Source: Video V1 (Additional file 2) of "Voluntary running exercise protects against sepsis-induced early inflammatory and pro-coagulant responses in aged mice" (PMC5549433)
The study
The authors keep male wild-type C57BL/6 mice to 22 months, give some of them running wheels for the last two months, inject saline (control) or fecal slurry (septic) into the peritoneum, and about 7 h later examine lung, liver and the capillaries of skeletal muscle.

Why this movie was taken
It is the example for the control group (saline; no running wheel), one of four example videos, one per group. It is intravital video of the surface of the right extensor digitorum longus muscle of an anaesthetised mouse, exposed, covered with a glass coverslip and epi-illuminated with green-filtered light. No fluorescent label is mentioned; red blood cells are what is followed in the capillaries. The camera was rotated so that most capillaries run horizontally, along the muscle fibres. Single panel; field width 835 µm. The printed clock runs from 00:38:57 to 00:39:17, about 20 s. The top and bottom edges may be out of focus.

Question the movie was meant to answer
In the capillaries of this muscle, which red blood cells move and which are stationary, and in what proportion of capillaries?

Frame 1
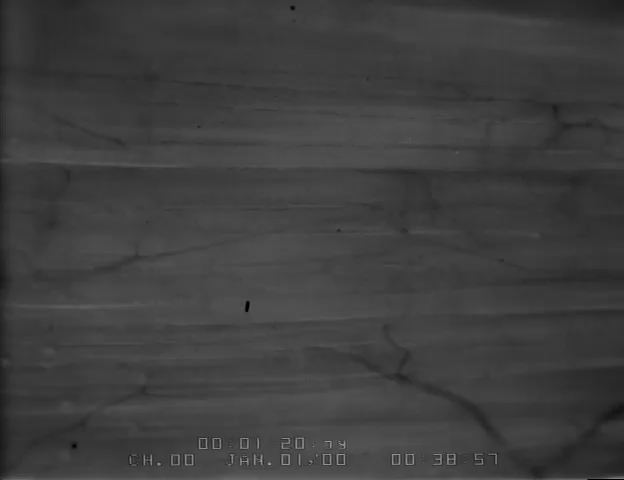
This is the microvascular bed of a mouse extensor digitorum longus: long parallel muscle fibres with capillaries running between them. Arterioles normally feed these capillaries, red cells pass through in roughly single file while oxygen diffuses into the fibres, and venules collect the blood. Haemoglobin absorbs green light, so red-cell-filled vessels look dark against the paler muscle, while a capillary holding only plasma would be almost invisible. Moving cells mean oxygen is being resupplied; a capillary with stationary cells soon has little left to deliver. In other septic muscle preparations, stopped-flow capillaries become more common (PMC9012880), so this aged, sedentary, saline-injected mouse provides the baseline.

At this moment the bed contains blood. Thin, faint, sometimes broken lines follow the fibres and are probably capillaries, although some may be fibre borders. Darker branches cross the fibres obliquely, and near the lower edge small branches join a trunk roughly 10–15 µm wide. It is probably a collecting venule, but an arteriole would branch similarly, and only flow direction can decide. The sharp black specks and rod are probably debris, not stalled cells. A single frame shows where red cells are, not whether they move, so perfusion is still undetermined.

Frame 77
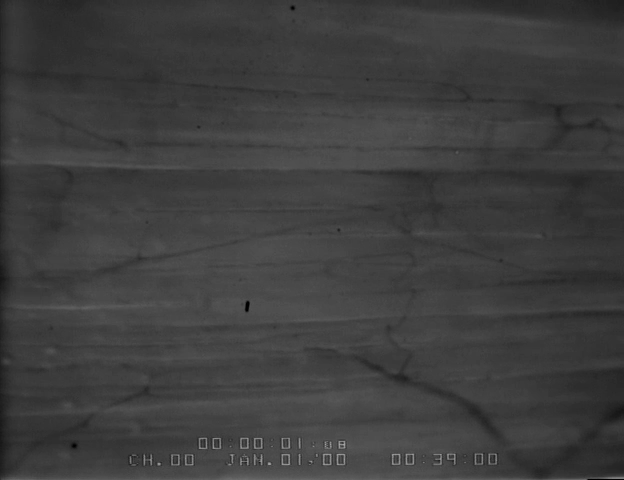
Red cells are streaming through several capillaries, so this part of the muscle is being resupplied with oxygen. Once the muscle's own movement is allowed for, pale plasma gaps slide steadily along the fibres between files of dark cells. In the two long capillaries among the upper fibres they run away from the upper branching vessels at about 55 and 35 µm/s, so those branches feed them and are probably arteriolar. A capillary along a mid-field fibre runs the opposite way at about 190 µm/s. In rat muscle of the same kind, perfused capillaries average about 150 µm/s (PMC7064932), so these speeds are ordinary.

The thin winding vessel drains that mid-field capillary. A long plasma gap travels along the capillary, turns the bend and passes down the winding vessel to the trunk within about 2 s. Cells in the trunk itself move from its narrow end toward its wide end, so flow converges and the trunk is a venule. The winding vessel's clearer outline is recovered image detail and not capillary recruitment, since the first frame is soft. The trunk keeps its width. The whole muscle sways by a few micrometres about 2.4 times a second while the debris stays fixed.

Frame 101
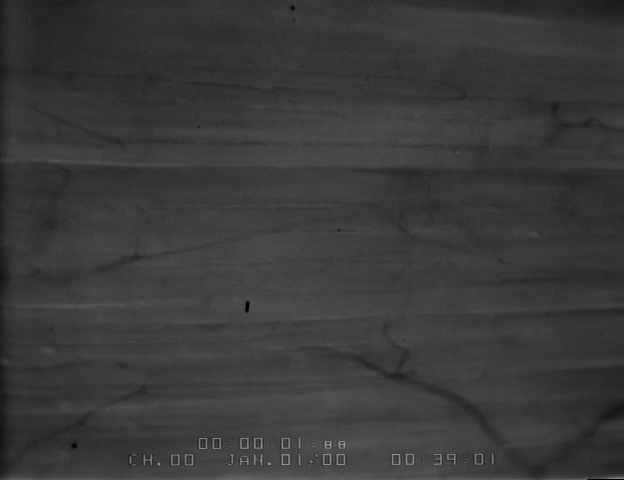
Red cells keep flowing in every capillary where they were seen moving, with no change in pace over these 0.8 seconds. In the uppermost long capillary a plasma gap about 15 µm long advances roughly 50 µm away from the arteriolar branches, close to 60 µm/s, while cells in the long capillary below it creep at about 25 µm/s. The capillary leading to the winding vessel's bend still carries cells at about 175 µm/s. Neighbouring capillaries in one muscle thus differ several-fold in red-cell supply, as is usual in resting muscle.

The trunk and its side branch keep their width and still drain toward the wide end of the trunk, so venous outflow is steady and no vasomotor response is visible. Fine vessels fade across the whole field together at the end, which is lost image detail and not red cells leaving. The muscle finishes about 5 µm away, mostly along its fibres, as part of the same repeated sway; flow therefore has to be judged against the vessel wall.

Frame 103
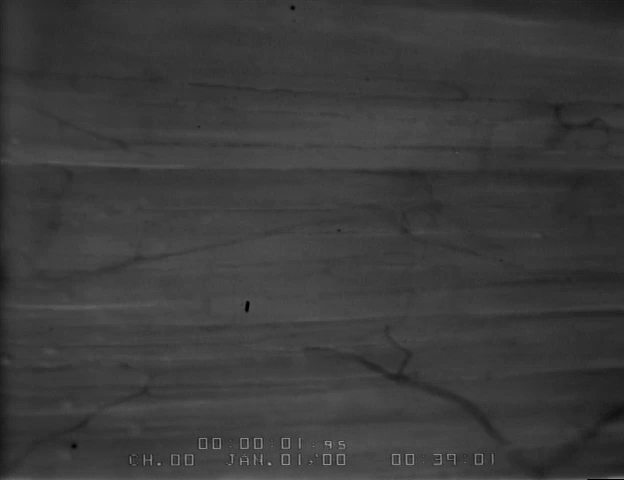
The muscle is carried along its fibres as a unit, taking its vessels with it, and too little time passes to judge flow afresh. The trunk, the mid-field vessels and the branches on both sides of the field all shift about 3–4 µm along the fibres and 1–2 µm across them within 0.07 s, while the debris stays fixed and vessel width is unchanged. The sway has been repeating about 2.4 times a second, or near 145 per minute. That matches breathing in other anaesthetised mice, about 150–180 per minute, better than their heartbeat, about 235–285 per minute (PMC8222234), so a breath transmitted to the limb is the likelier cause.

The movement averages about 50 µm/s, as fast as the cells in the uppermost long capillary, and here it runs toward the arteriolar branches, against those cells. Uncorrected, it would hide or even reverse their apparent flow. Red cells at the speeds seen just before would advance only 2–4 µm in the slow capillaries and about 12 µm in the fast ones. The files match from start to end about as well without any advance in the slow pair, so nothing suggests that flow has changed.

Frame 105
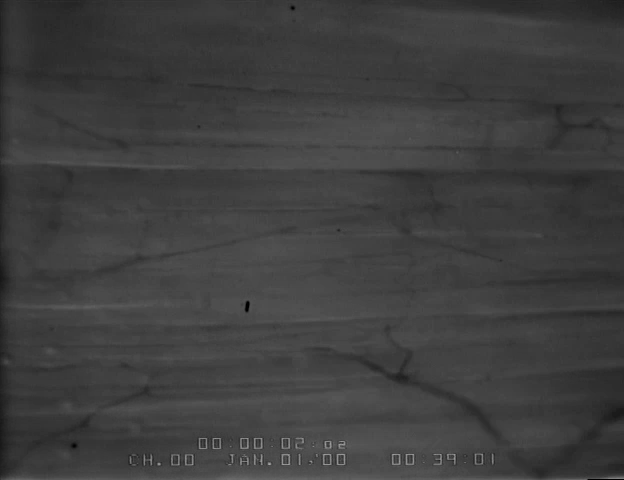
Red cells advance while the muscle is almost at rest, which separates flow from tissue movement. The muscle and its vessels move less than about 1 µm over this 0.07 s, after the 3–4 µm swing just before. In the capillary that leads to the winding vessel's bend, the pattern of cells and plasma shifts about 11 µm toward the bend, near 160 µm/s, in line with its earlier speed. The files in the two long capillaries among the upper fibres move only 1–3 µm, as expected for their slower flow.

Blood still fills the larger vessels to the same width. Among the finer ones, some segments sharpen while others blur: the upper branches become clearer, a small loop in the mid-field fades, and the winding vessel faintly returns. Flow at these speeds could not fill or empty whole segments within a tenth of a second, so slight movement through focus or lost image detail explains this better.

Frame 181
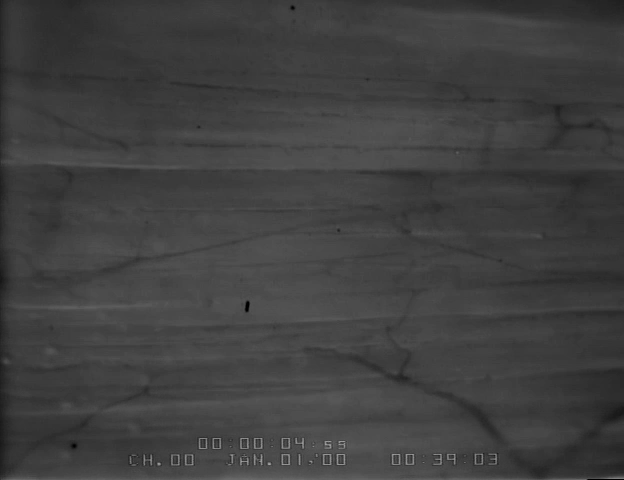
A plasma gap and the dense file of red cells behind it travel along the uppermost long capillary, the clearest sign of flow so far. The gap moves roughly 135 µm in 2.5 s, away from the arteriolar branches at 50–60 µm/s relative to the wall, and lengthens from about 17 to 27 µm on the way. The dark file follows at the same pace, so the capillary is receiving cells in uneven trains. The long capillary below it continues more slowly, at about 25 µm/s, and shows several narrower gaps moving the same way.

Blood elsewhere drains toward the trunk. Cells in the mid-field capillary still run toward the winding vessel's bend at about 175 µm/s, pass down the winding vessel at roughly 275 µm/s, and leave along the trunk toward its wide end at about 150–225 µm/s. This again marks the trunk as a venule and the winding vessel as its tributary. The trunk keeps its width near 13 µm, so no vasomotor response is evident there.

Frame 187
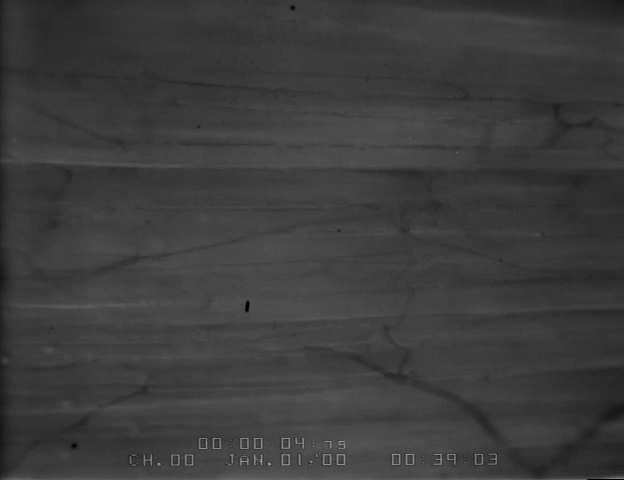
Red cells keep flowing through the uppermost long capillary: its dense file and the plasma gap ahead of it advance about 11 µm in 0.2 s, away from the arteriolar branches. That is about 55 µm/s relative to the wall. The muscle itself shifts about 2 µm along the fibres and 2 µm across them, so tissue motion cannot account for it.

Other capillaries are flowing too, at very different speeds. The long capillary just below shifts its cells about 5 µm, near 25 µm/s. The capillary feeding the winding vessel's bend and one along the lower fibres, running toward the winding vessel's lower course, both carry cells about 40 µm, near 200 µm/s, in the opposite direction along the fibres. Opposed flow fits capillaries fed from different arterioles and collected by different venules. The trunk and its branches keep their width. The winding vessel's upper part fades as fine lines soften elsewhere, so nothing indicates that it has emptied.

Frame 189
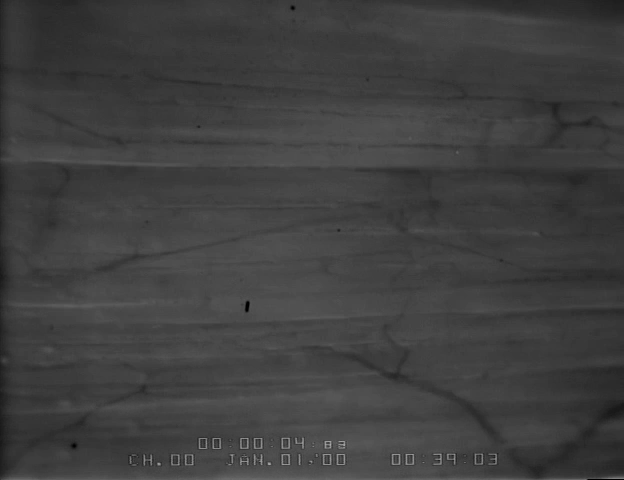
Red cells continue along the lower fibres while the muscle makes another small swing. In the capillary running toward the winding vessel's lower course, the pattern of cells and gaps advances about 13 µm in 0.07 s, near 200 µm/s and unchanged from the moment before. The dense file in the uppermost long capillary moves about 4 µm further from the arteriolar branches, consistent with its earlier pace, but a step this small is weak evidence alone.

The muscle and vessels shift together by about 2 µm, partly along the fibres and partly across them, as another phase of the breath-like sway. This shift runs the same way as flow in the uppermost capillary and would exaggerate it if not removed. The winding vessel's upper part and the small mid-field loop return together while another oblique vessel sharpens. Such scattered, near-simultaneous changes fit a slight shift in focus or image detail better than capillaries filling within 0.07 s, so both vessels probably held blood throughout. The trunk's width is unchanged.

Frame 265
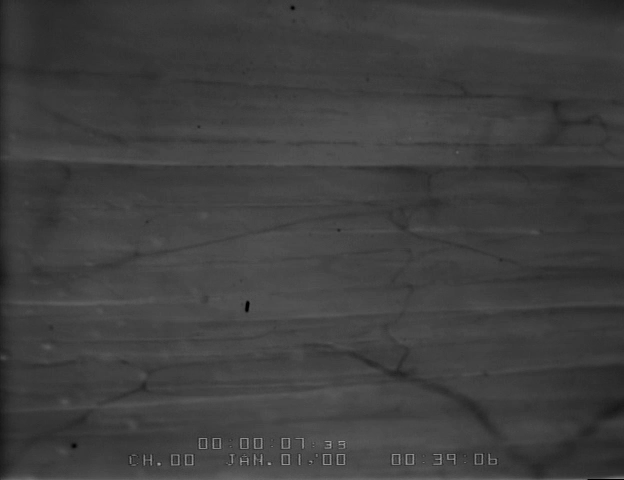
Red cells in both long capillaries among the upper fibres first speed up and then slow by the end. The uppermost averages about 80 µm/s and the one below it about 40 µm/s over these 2.5 s, both still running away from the arteriolar branches. The lower one's line is split into files by pale plasma gaps of roughly 20–50 µm, and these are carried along it with the cells, so the changed pattern is transport along the capillary and not a rearrangement in place.

The winding vessel collects blood from both sides. Besides the mid-field capillary that enters its bend at about 225 µm/s, two fine capillaries on the far side of the winding vessel run toward it at roughly 30 and 90 µm/s. Flow that converges like this, then continues down to the trunk, is the pattern of venous drainage. The muscle settles about 3 µm across its fibres early in the interval and goes on swaying, too little to redraw any file. The trunk keeps its calibre.

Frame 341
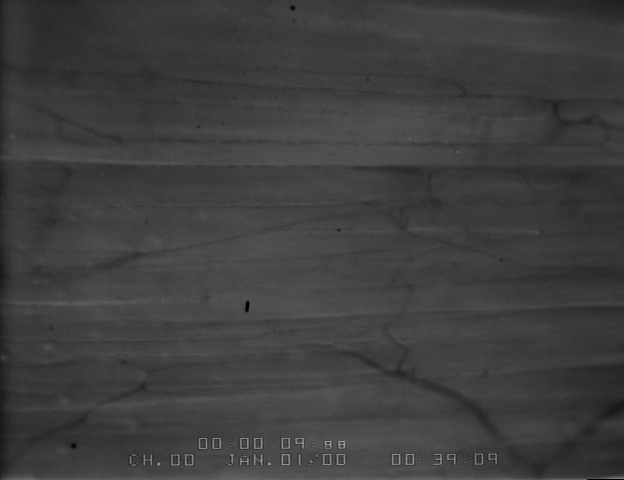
Flow in the two long capillaries among the upper fibres slows sharply and then recovers, while the mid-field capillary hardly changes. Around stopwatch 8.4 the lower of the pair falls to about 10–15 µm/s, nearly stopping, and the uppermost to about 30; by the end they have returned to roughly 30 and 100 µm/s. The plasma gaps in the lower one move along with its cells, about 50 µm over the interval, so its more continuous look at the end comes from different files reaching each place and some lost detail. The capillary entering the winding vessel's bend keeps near 200 µm/s throughout.

Because the slowing is shared by two capillaries that leave the same branches, and absent from one that does not, its cause probably lies upstream in their common feed. A brief arteriolar constriction is one guess, but the visible branches show no clear change in width. The winding vessel goes on draining toward the trunk, and its fading at the close coincides with blurred neighbours, so it has not emptied. The trunk keeps its calibre.

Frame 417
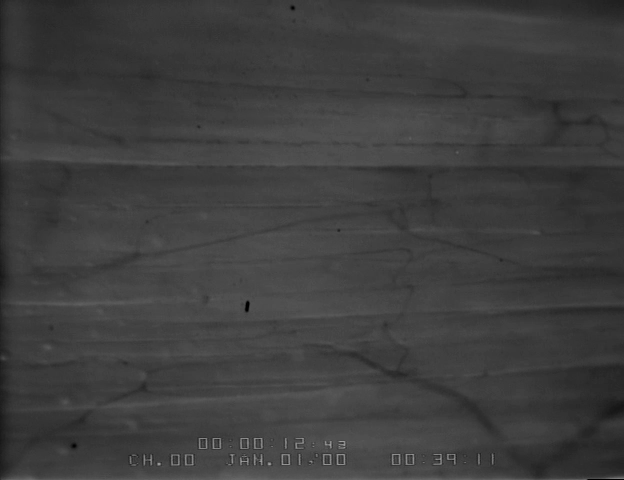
Red cells in the two long capillaries among the upper fibres surge after their slow phase. Near stopwatch 10.4 the uppermost reaches about 125 µm/s and the lower one about 60 µm/s, three to five times their recent minimum, before easing to about 65 and 30. New plasma gaps of roughly 20–30 µm enter the lower capillary from the arteriolar branches and are carried along with the trains of cells, which is why its line now looks broken.

The capillaries on the far side of the winding vessel quicken at nearly the same time, to about 95 and 160 µm/s, whereas the one entering its bend stays near 200 µm/s. Red-cell supply is therefore being redistributed among neighbouring capillaries within seconds, and not raised across the whole bed. The winding vessel reaches its sharp bend and turns into the fine capillary along a fibre, and cells flow through this connection toward the trunk. Its lower end and the trunk pale together at the close while mid-field vessels stay sharp, so a focus change is likelier than loss of blood; the trunk's width is unchanged.

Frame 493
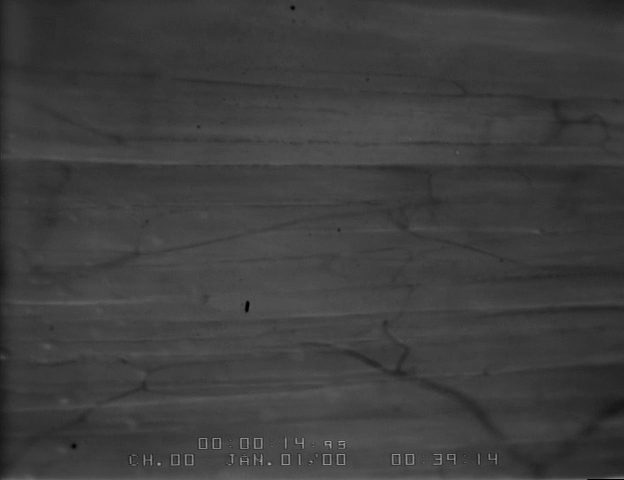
Flow in the two long capillaries among the upper fibres stays brisk for about a second and then falls again. The uppermost carries cells at about 75–95 µm/s at first and about 35 at the end; the lower one drops from about 30–35 to 15 µm/s. Trains and gaps move along both continuously, away from the arteriolar branches, so the smoother middle stretch now seen in the lower capillary is a different set of cells. Capillaries on the far side of the winding vessel slow less or later, and the one entering its bend holds near 225 µm/s.

The fall again affects capillaries sharing a feed and spares the mid-field one, which strengthens the idea of upstream control over a local blockage. The trunk and its side branch regain contrast without changing width, which supports the view that their paling was optical. Blood continues down the winding vessel to the trunk even as its upper bend fades, partly returns and fades again, so uneven depth as the muscle moves explains the fading.

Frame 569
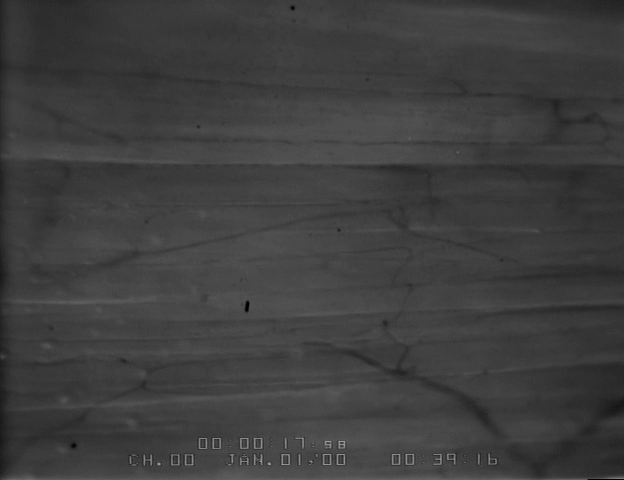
Red cells in the long capillaries among the upper fibres nearly stall a second time and then move on. Around stopwatch 15.5 the lower one creeps at about 5–15 µm/s and the uppermost at about 35–45; within the next second and a half they are back to roughly 40–55 and 90 µm/s. The earlier slow phase came about 7 s before. Terminal arterioles of hamster muscle change diameter rhythmically with a similar period, about 7 s (PMC6345695), so vasomotion in a feeding arteriole is a reasonable guess, but two episodes do not establish a rhythm and no such arteriole is seen to constrict.

The capillary entering the winding vessel's bend keeps near 200 µm/s, and the winding vessel still drains to the trunk, whose width is steady. A compact dark spot on its lower course keeps its place while cells pass through the vessel. It is probably where a tributary joins or the vessel turns in depth, not a cell blocking the way. The near-stalled capillary would count as moving, because its cells restart within a second or two.

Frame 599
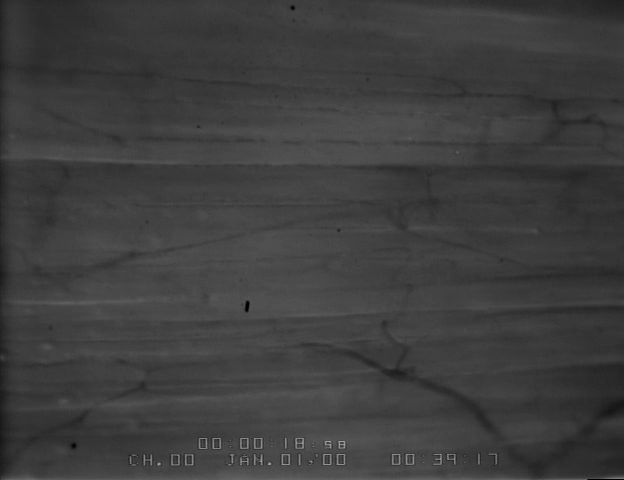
Red cells are again moving freely in the long capillaries among the upper fibres, at about 60–85 µm/s in the uppermost and 45–50 µm/s in the one below. The row of dark files in the lower one, with pale plasma gaps up to roughly 40 µm, slides away from the arteriolar branches by close to 50 µm in this second. The capillary entering the winding vessel's bend still carries cells toward the venous side at about 150–200 µm/s. The muscle shifts only about 1 µm overall between its breath-like swings.

The winding vessel's upper bend fades while its lower end and the trunk stay dark and flowing, again fitting a change in depth. The trunk keeps its calibre. At least ten of the lines along the fibres have shown moving red cells by now. A few fainter ones show no passing cells and could be stopped capillaries or fibre borders. Moving capillaries clearly predominate here, although the unsorted lines leave the exact proportion open.

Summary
Arterioles supply the capillaries running along these muscle fibres, and red cells release oxygen as they pass toward venules. Haemoglobin absorbs green light, so red cells look dark and plasma gaps pale. From 00:38:57 to 00:39:17 red cells flow through most of the capillaries that can be followed. Two long capillaries among the upper fibres carry trains of cells away from the upper branching vessels, which are therefore probably arteriolar, at about 30–125 and 5–60 µm/s. A mid-field capillary runs the opposite way at a steady 175–225 µm/s. Its cells turn a sharp bend into a winding vessel, which passes them to the trunk; flow in the trunk runs toward its wide end, so it is a venule. The two upper capillaries slow together near stopwatch 8.4 and 15.5 and surge between, near 10.4, while the mid-field one hardly changes. The larger vessels show no clear change in calibre. The whole muscle sways by about 3–5 µm some 2.4 times a second, probably with breathing.

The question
The movie answers much of it. Of 17 lines followed along the fibres, ten carry clearly moving red cells, three give weaker signs of movement and four show none. The best evidence is a plasma gap that travels along the uppermost long capillary from stopwatch 1.1 to past 4.8 at close to 60 µm/s, and the files sliding continuously through the capillary below it. The four silent lines may be stopped capillaries, fibre borders or vessels out of focus, so they cannot simply be counted as stationary, and 10 of 17 is a minimum and not a proportion. No capillary was shown to stay stationary; one slows almost to a halt twice and restarts. In the septic example of the same study, rows of dark beads stay fixed in many capillaries, a pattern not clearly found here. Mostly moving capillaries fit the low stoppage expected of a control; in healthy rat muscle of the same kind 85–90% of red-cell-containing capillaries flow continuously (PMC7064932).

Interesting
First, two upper capillaries that share a feed slow and surge together, about three- to five-fold, with slow phases about 7 s apart, while the mid-field capillary does not follow. Control in a common arteriole upstream would explain this, and vasomotion of similar period is known in hamster muscle (PMC6345695). Confidence in the shared change is high, in its cause low. Longer recordings that include the feeding arteriole's diameter would test it.

Second, neighbouring capillaries run in opposite directions along the fibres and differ several-fold in speed. Cells also arrive in trains separated by gaps of roughly 10–50 µm, so oxygen supply varies from fibre to fibre and from second to second. I am confident of the directions; the effect on oxygen is inferred. Imaging red-cell oxygen saturation along both streams would show whether they exchange oxygen.

Third, the winding vessel gathers blood from capillaries on both sides before it joins the trunk, which makes it a small collecting venule. Confidence is fairly high for the capillary at its bend, where plasma gaps can be followed through, and moderate for those on the far side. Labelled plasma and imaging in depth would settle the remaining junctions.

